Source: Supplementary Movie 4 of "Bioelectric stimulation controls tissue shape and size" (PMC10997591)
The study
The authors grow MDCK-II canine kidney cells in a basement-membrane hydrogel (Geltrex) as cysts, which are hollow balls with a single-layered wall, apply a direct-current electric field in a perfused bioreactor, and film how the tissues respond.

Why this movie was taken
It is a cell viability control for the stimulation experiments. Left panel: transmitted light (grey). Right panel: the same field in red, showing ethidium homodimer-1 (EthD-1), a dead-cell dye that enters cells with damaged membranes and fluoresces on binding nucleic acid; 1 µM was loaded 1 h before stimulation and kept in the perfusion medium. No inhibitor is mentioned. 10x imaging, 10 min per frame; scale bar 50 µm. A printed clock runs from 0 to 1200 min, and a label gives the field state ("Field OFF", or "Field ->" during stimulation). The legend states 1 h off, 4 h on, 3 h off, which is shorter than the printed clock, so follow the on-screen label. The field strength is not stated for this movie.

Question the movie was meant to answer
What happens to the cyst and to its EthD-1 signal before, during and after stimulation?

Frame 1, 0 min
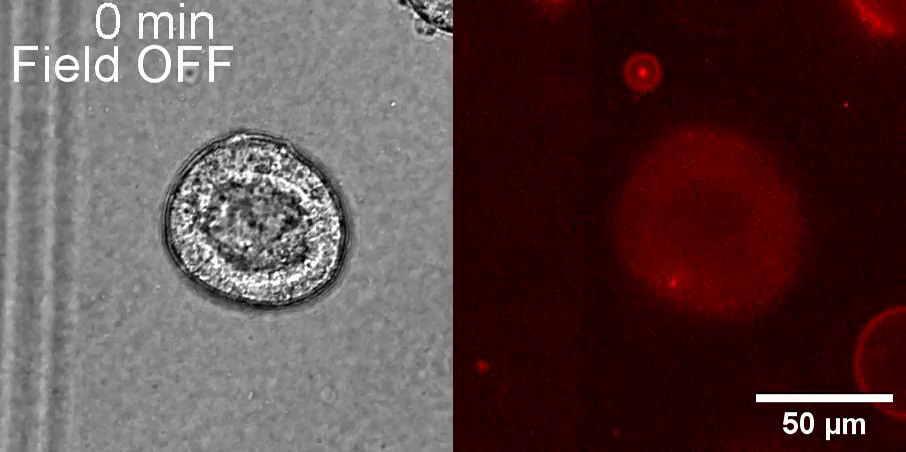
This MDCK-II cyst is a closed kidney epithelium, a single layer of cells around a fluid-filled lumen. In such cysts generally, the basal faces rest on the matrix and the apical faces line the lumen. Tight junctions seal the cells together, while ion pumps and channels drive salt, and with it water, inward, so that lumen pressure inflates the shell against the tension of its wall. An imposed direct current must cross or skirt this resistive wall, so it could disturb ion transport and swell the lumen. It could also simply injure membranes, and EthD-1 tests that: the dye is excluded by intact cells and brightens on nucleic acid once a membrane fails.

Before stimulation the cyst looks intact and at rest. It is nearly round, about 65 µm across, with a smooth, unbroken outer edge and a thick wall around a modest central lumen, whose granular look may come partly from cells above and below focus. EthD-1 gives only a faint haze over the cyst, slightly weaker at its centre, with no bright nuclei; this is probably weak background from dye or autofluorescence rather than death. One small bright spot near the wall's edge could be a dying cell or debris, and a few others lie outside the cyst. This is the baseline for judging any field-induced damage.

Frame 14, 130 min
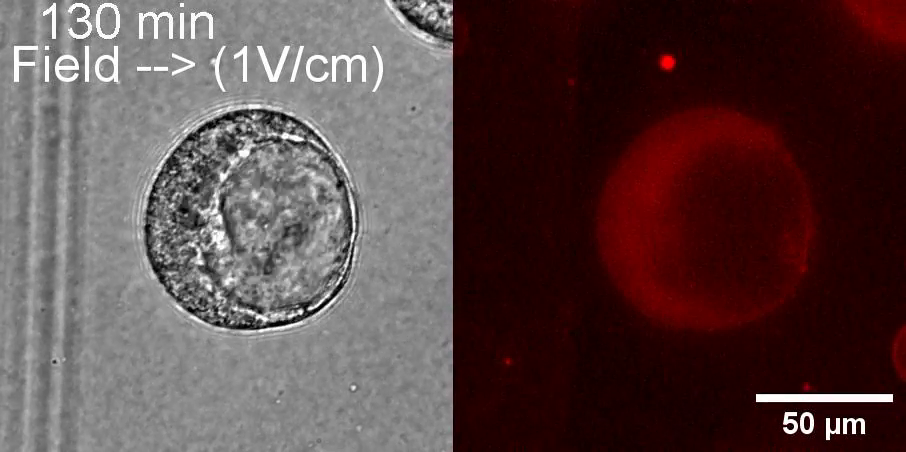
The field has set off inflation of this cyst, followed by a reorganisation of its wall. While the field was off the epithelium held steady. Within about 30 min of switch-on at 60 min the lumen had enlarged and its border cleared, partly helped by a focus shift, and the outer diameter has now grown from about 65 to nearly 80 µm, roughly a 70% gain in volume. That is too fast for cell division, so fluid has probably entered the lumen, with water following field-driven ion transport, though these frames cannot identify the route.

Symmetry broke between 90 and 130 min: the wall facing the arrow's tail thickened while the opposite wall stretched into a thin shell. The whole cyst also began moving: after riding 5-7 µm along the arrow with the gel at switch-on, it travelled about 10 µm toward the tail through nearly stationary gel. Cells are probably migrating around the shell and crowding on one side. In the paper's nuclear-tracking movie cells crowd at the arrow's head, so the direction here is opposite and unexplained.

EthD-1 specks appear in the thinning arrow-side wall from about 90-110 min, perhaps a damaged cell or debris coming into focus. The baseline spot on the other side has faded. Elsewhere the haze merely follows the thicker cell mass, so widespread death does not explain the swelling.

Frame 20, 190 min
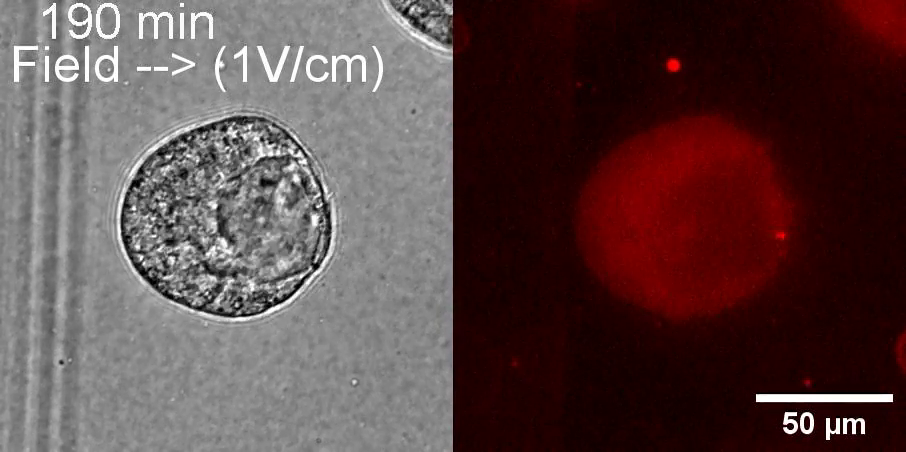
The cyst has stopped swelling. Its thickened wall now encroaches on a shrinking lumen, and the whole tissue continues toward the arrow's tail. From 130 to 160 min the outline loses about 16% of its projected area and the lumen contracts, then the cyst partly re-expands within 10 min, before the lumen shrinks again to roughly 40 µm across. Debris in the gel stays about equally sharp, so a focus change is an unlikely cause. The lumen is probably losing fluid, perhaps through a transient leak that reseals, which would be a milder form of the rupture and deflation shown by another cyst in the paper's companion movie.

The thick side deepens from about 27 to 36 µm. Radial streaks there at 150 min suggest tall cells pointing at the lumen, so lengthening or crowding of cells probably adds to the asymmetry. Both outer edges shift about 9 µm against nearly stationary gel, suggesting electrotaxis of the cyst rather than swelling alone.

The EthD-1 specks in the thin wall give way to one compact spot, clear by 170 min and brighter by 190 min. It could be one damaged cell, possibly near a leak, or debris; no dye or fluid is seen crossing there. The rest shows only haze, so widespread death is not driving the remodelling.

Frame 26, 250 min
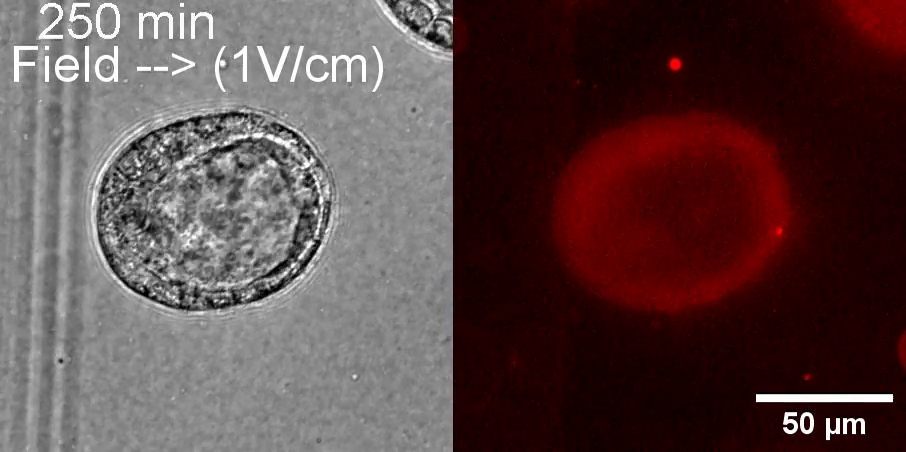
The cyst is inflating again, so the halt at 190 min was a pause rather than the end of swelling. After little change to 200 min, its lumen widens steadily from about 40 to 60 µm along the field axis. Fluid influx probably exceeds leakage again, with fluid still retained by the epithelium, although the tail-side lumen border is hard to place.

The tail-facing wall thins from about 36 to 20 µm as its outer edge advances roughly 9 µm, while the opposite edge stays almost fixed. The cyst therefore elongates to about 85 µm at nearly constant height. This is mainly one-sided expansion rather than migration of both edges. The arrow-side wall meanwhile thickens from about 4 to 5-8 µm, so the shell becomes more even. Crowded cells are probably flattening or spreading out of the thick side, helped by lumen pressure.

EthD-1 haze forms a clearer ring as the lumen displaces cell mass, while its total hardly changes. The single spot persists in the arrow-side wall without new bright nuclei, so widespread membrane failure remains unlikely.

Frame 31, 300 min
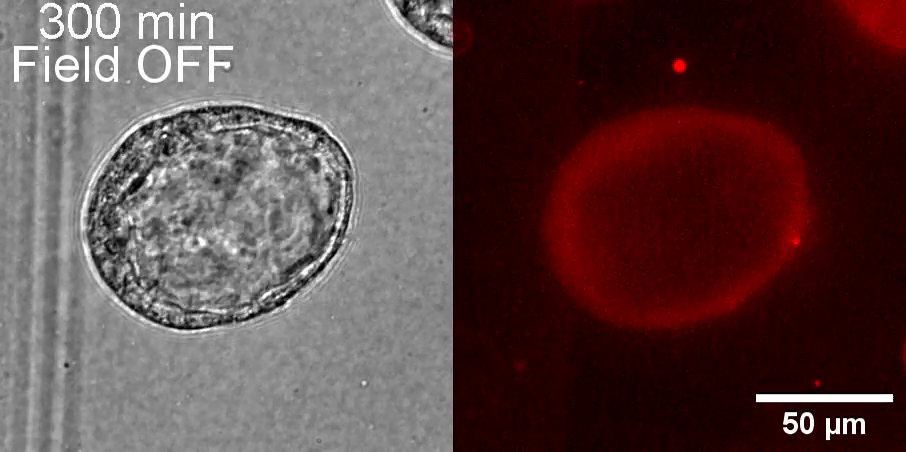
The cyst kept filling until the end of stimulation, now pushing outward at both ends. It grew from about 86 × 74 to 98 × 82 µm, roughly a 40% gain in volume if it is an ellipsoid. Both outer edges advanced relative to the surroundings, so this is inflation rather than migration. Fluid influx probably still exceeded leakage, stretching the cells over a larger lumen. The arrow-side wall is a thin sheet of about 4-6 µm while the tail-facing wall has thinned from about 20 to 16 µm, so the asymmetry shrinks but persists.

Growth stalled between 290 and 300 min, as the field went off; one frame cannot show whether fluid drive has stopped.

EthD-1 adds no bright nuclei, and its total over the cyst hardly rises while the cyst swells. Its single bright spot moves outward with the wall, suggesting attachment. The labelled 1 V/cm drops only about 10 mV across this cyst, far below the hundreds of millivolts typically needed to porate membranes.

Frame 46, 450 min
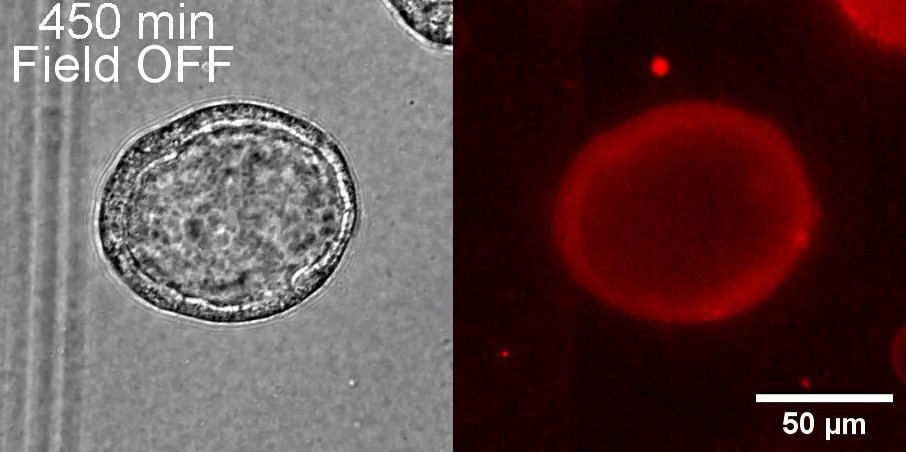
Switching off the field stopped the swelling, but the epithelium kept most of its fluid and slowly evened out its wall. The cyst shortened along the field axis from about 98 to 95 µm by 320 min, probably through slight fluid loss or elastic recoil as the field-driven influx ended. It then changed little, reaching about 94 × 80 µm. A lumen that stays inflated for 150 min without the field suggests that the junctions remain tight and basal secretion roughly balances leakage.

The tail-facing wall thins from about 16 to 10-12 µm, though its upper flank stays thickest, and the lumen border becomes smoother. Without a directional cue, cells are probably spreading out of the crowded side. The cyst also starts to move back: gel and cyst together jump 3-5 µm toward the tail at switch-off, but from 320 min both edges shift about 6 µm along the arrow while the gel barely moves, so the tailward migration is reversing.

The EthD-1 wall spot dims and blurs, while a second small spot becomes clear in the lower arrow-side wall after about 310 min. Haze brightens over the wall by roughly a third, partly through refocusing at switch-off. No bright nuclei appear, so delayed widespread death is not evident.

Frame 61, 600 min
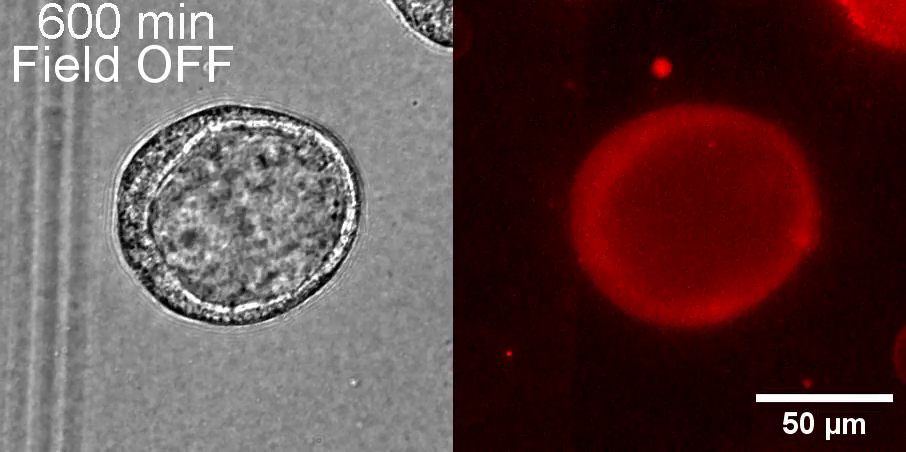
The cyst is relaxing toward a rounder shape, but the earlier evening-out of its wall has reversed. Between 450 and about 550 min it shortened along the former field axis from roughly 94 to 88 µm, while its height stayed near 80 µm. Most of this came from the tail-facing edge retreating several micrometres, more than the debris drifted. Total volume fell only slightly, so cortical tension and gel recoil are probably rounding the shell, with modest fluid loss.

From about 550 min the epithelium thickened again on the tail-facing side, to about 13 µm, and to roughly 16-18 µm along its upper flank, narrowing the lumen. Cells there may be regaining height or crowding as stretch eases, although cyst rotation or a focus change could bring a thicker region into view. The asymmetry can therefore re-emerge without the field.

EthD-1 haze brightens by about a quarter over the whole cyst, proportionally most over the lumen, so the thicker wall alone does not explain it. The neighbouring cyst brightens too, which points to slow dye or autofluorescence build-up. Both wall spots stay blurred and no bright nuclei appear. Five hours after switch-off, widespread delayed death is still not evident.

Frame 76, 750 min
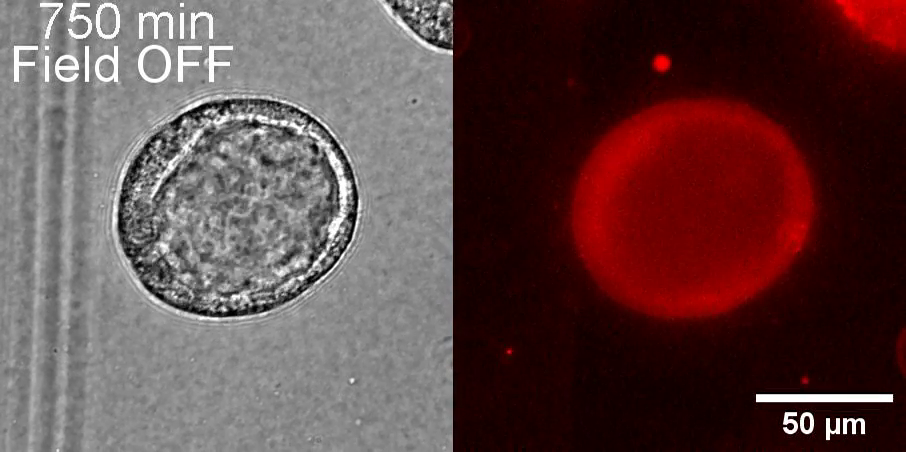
The epithelium is now near a steady state: it holds its fluid while cells rearrange within the wall. The cyst stays about 88-90 × 80-81 µm, apart from a slight, reversible widening around 650 min, so secretion probably still balances leakage more than seven hours after switch-off.

The wall remains uneven. The tail-facing side thickens modestly, from about 13 to 15-17 µm, while the upper flank stays near 16 µm with a flattened lumen face by 750 min. Taller or more crowded cells there could produce this, although the blurred lumen border leaves a focus change possible. The old EthD-1 spot keeps nearly the same place in the opposite wall, which argues against much in-plane rotation; rotation out of the plane is not excluded.

EthD-1 haze goes on brightening across the whole cyst, by about a fifth; the thick flank is brightest, but the lumen area gains proportionally more. Dye could be building up in or over the lumen, or cells above and below it may contribute. The old spot resolves into small specks by 720-750 min, perhaps fragments of one dying cell or debris refocusing. No bright nuclei appear, so this is not widespread death.

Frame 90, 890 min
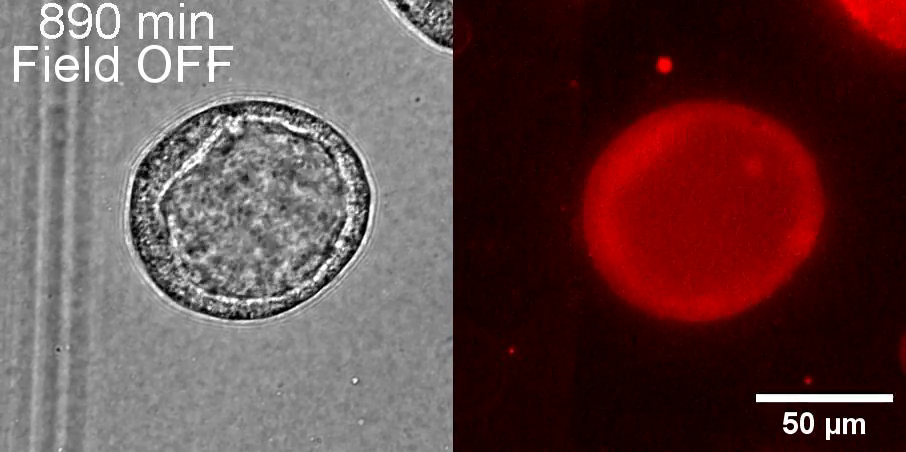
The epithelium holds a steady volume while its lumen face sharpens and the whole cyst creeps along the former field direction. It remains about 88 × 81 µm nearly ten hours after switch-off, so fluid secretion probably still balances leakage. Both ends advance steadily by 4-5 µm, whereas nearby debris drifts only about 1 µm. This is translation rather than swelling; with no field present, cell traction or local gel relaxation could drive it.

The upper flank stays about 16 µm thick, and its straight lumen face now meets the neighbouring walls at distinct corners. The opposite wall is perhaps slightly thicker, at 7-8 µm. Cells may be keeping a taut apical surface across a crowded patch, though clearer focus contributes.

A faint EthD-1 patch emerges over the lumen after about 800 min and becomes compact by 890 min: perhaps a dying cell on the cap or shed into the lumen, or debris refocusing. The old wall specks blur, and the rest shows only haze, so this is at most an isolated death.

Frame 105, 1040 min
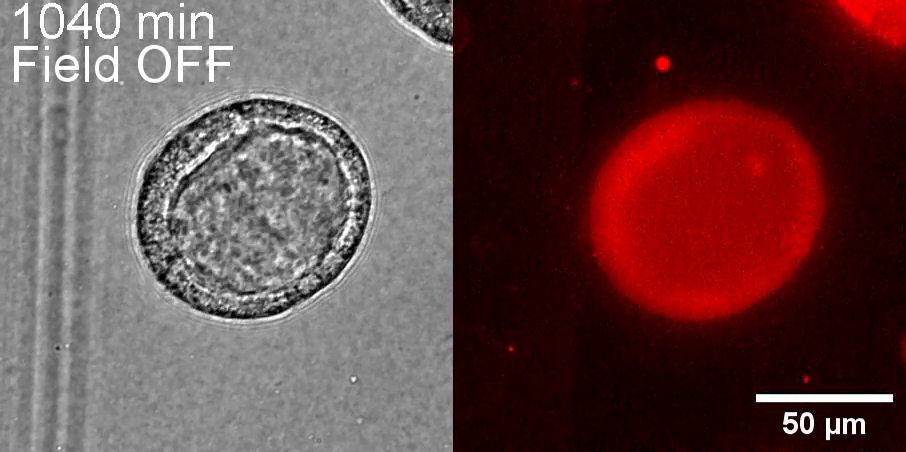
The epithelium is slowly drawing in on the side that faced the arrow's tail, while the rest of the shell holds its place. That edge retreats about 3 µm, mostly by 990 min, but the opposite edge stays put, so the earlier creep has given way to rounding: the cyst goes from about 88 to 85 µm long at nearly constant height. Cortical tension is probably shortening the wall there, with slight net fluid loss.

The lumen narrows a little more than the outer outline as the lower wall thickens from about 8 to 10 µm. The upper flank stays thickest, with a straight lumen face. Cells probably regain height as stretch eases, though changing focus or added cells could contribute.

EthD-1 haze brightens gradually across the cyst and its neighbour. The thick flank stays brightest, but the lumen area gains at least as much and is now nearly as bright as the wall. It stays diffuse, suggesting slow dye or autofluorescence build-up rather than membrane failure; necrotic kidney cells labelled with this dye carry distinct nuclei 10-100 times brighter than background (PMC1810561). The patch over the lumen persists and sharpens in nearly the same place, so it may be attached; the old wall specks fade. Death remains isolated at most, over 12 h after switch-off.

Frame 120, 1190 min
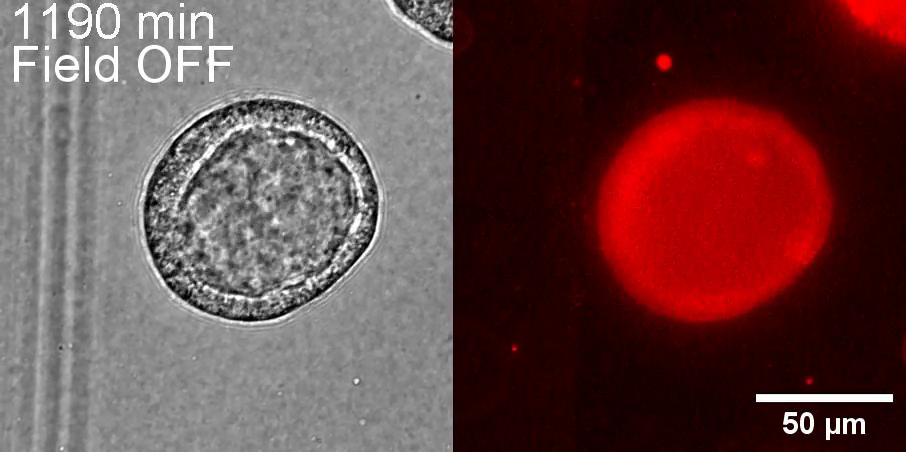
The epithelium ends the movie as a closed, inflated cyst, with its fluid balance apparently holding nearly 15 h after switch-off. It stays about 86-87 × 81-82 µm, so the earlier inward rounding has stopped. A shift of 2-3 µm along the former field axis is partly matched by about 1-1.5 µm of debris drift, leaving little clear evidence of migration.

Cells are still adjusting within the wall. The straight lumen face of the thick upper flank curves and its corner softens after about 1120 min, while the lower arrow-side wall flattens into a slightly angular outline. Apical tension is probably redistributing as neighbours rearrange, though focus may contribute.

EthD-1 specks brighten in that lower arrow-side wall by 1160 min and persist: perhaps a locally damaged cell, or the old wall specks refocusing. The patch over the lumen remains faint and the haze diffuse. Isolated death is possible, but widespread membrane failure does not follow stimulation, so the swelling seems to be a response of living epithelium.

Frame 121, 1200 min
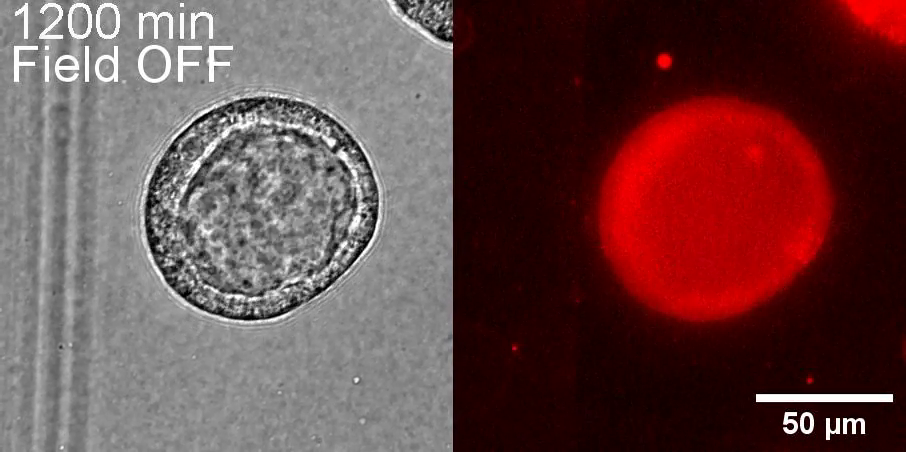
The epithelium does not visibly change in this last 10 min. It remains closed around a full lumen at about 86 × 82 µm, and edge shifts of about 1 µm are within frame-to-frame variation. Secretion and leakage therefore still appear balanced 15 h after switch-off, with the cyst larger than its original 65 µm. The lumen face of the thick upper flank looks straighter again, so the softening noted at 1190 min may have been partly focus rather than a lasting redistribution of tension.

EthD-1 still marks only the small patch over the lumen and the specks in the lower arrow-side wall, with no bright nuclei. The living-epithelium reading holds for this cyst, but the movie shows no deliberately killed cells to confirm how a dead nucleus would look here. The neighbouring cyst at the field's edge is much brighter, which could mean greater cell mass or dead cells, so the conclusion should not be extended to it.

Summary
This MDCK-II cyst is a kidney epithelium, probably sealed by tight junctions, whose lumen size reflects the balance of ion-driven fluid secretion, leakage and wall tension. It held steady at about 65 µm until the field came on at 60 min. Within about 30 min the lumen enlarged, and by 130 min the cyst was nearly 80 µm across, too fast for cell division and so probably fluid influx. The wall thickened toward the arrow's tail and thinned opposite, and the whole cyst moved tailward. Swelling paused and partly reversed from 130 to 190 min, then resumed, reaching about 98 × 82 µm by 300 min, when the field went off.

The epithelium then relaxed slightly but kept most of its fluid, ending at about 86 × 82 µm at 1200 min. Its outline rounded, its wall stayed uneven, and it crept back along the arrow. EthD-1 marked only small spots. Its diffuse haze roughly tripled without bright nuclei appearing, so the swelling probably came from living cells.

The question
Before stimulation (0 min) the cyst is compact and shows faint EthD-1 haze plus one small bright spot. During stimulation it inflates and becomes asymmetric; specks appear in the thin arrow-side wall from about 90-110 min and give way to one spot by 170 min, with no bright nuclei (250 and 300 min). Afterwards (600, 890 and 1200 min) it stays inflated. A second wall spot shows after about 310 min, a small patch later appears over the lumen and a few specks persist, while the haze brightens, proportionally most over the lumen.

The movie answers clearly for morphology and partly for viability. It argues against widespread membrane failure, but isolated deaths remain possible. The neighbouring cyst and the rupturing cyst in the paper's companion movie brighten in a similar slow way, which favours dye or autofluorescence build-up over injury to this cyst alone. There are no deliberately killed cells and no unstimulated cyst for comparison. One cyst cannot establish general safety.

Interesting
1. Inflation paused from 130 to 190 min under a continuous field, with about 16% of the projected area lost by 160 min and most of it regained within the next 10 min. Transient leakage, contraction or adjusting ion transport could explain this. The pause is fairly certain, since debris in the gel stayed about equally sharp; its cause is not. Test with lumen volumes from 3D imaging, a luminal tracer, and CFTR or myosin inhibitors.

2. The tail-facing wall thickened, and the cyst's centre moved about 25 µm toward the tail through the gel from 80 to 250 min, then recovered about 15-17 µm from 320 to 1200 min. This could be field-guided crowding and migration that only partly reverses. The paper's nuclear-tracking movie shows cells crowding at the arrow's head instead, so the direction needs explaining: a different arrow convention or a real difference between preparations. Displacement and asymmetry are clear. Test by reversing the field while tracking labelled nuclei and gel beads.

3. The lumen stayed enlarged for 15 h after switch-off, suggesting a new balance of secretion, leakage and wall mechanics, or lasting gel remodelling. Retention is clear, but ordinary growth could contribute. Test with unstimulated controls, secretion blockers added after switch-off, junction-permeability assays and laser puncture to see whether the wall recoils.

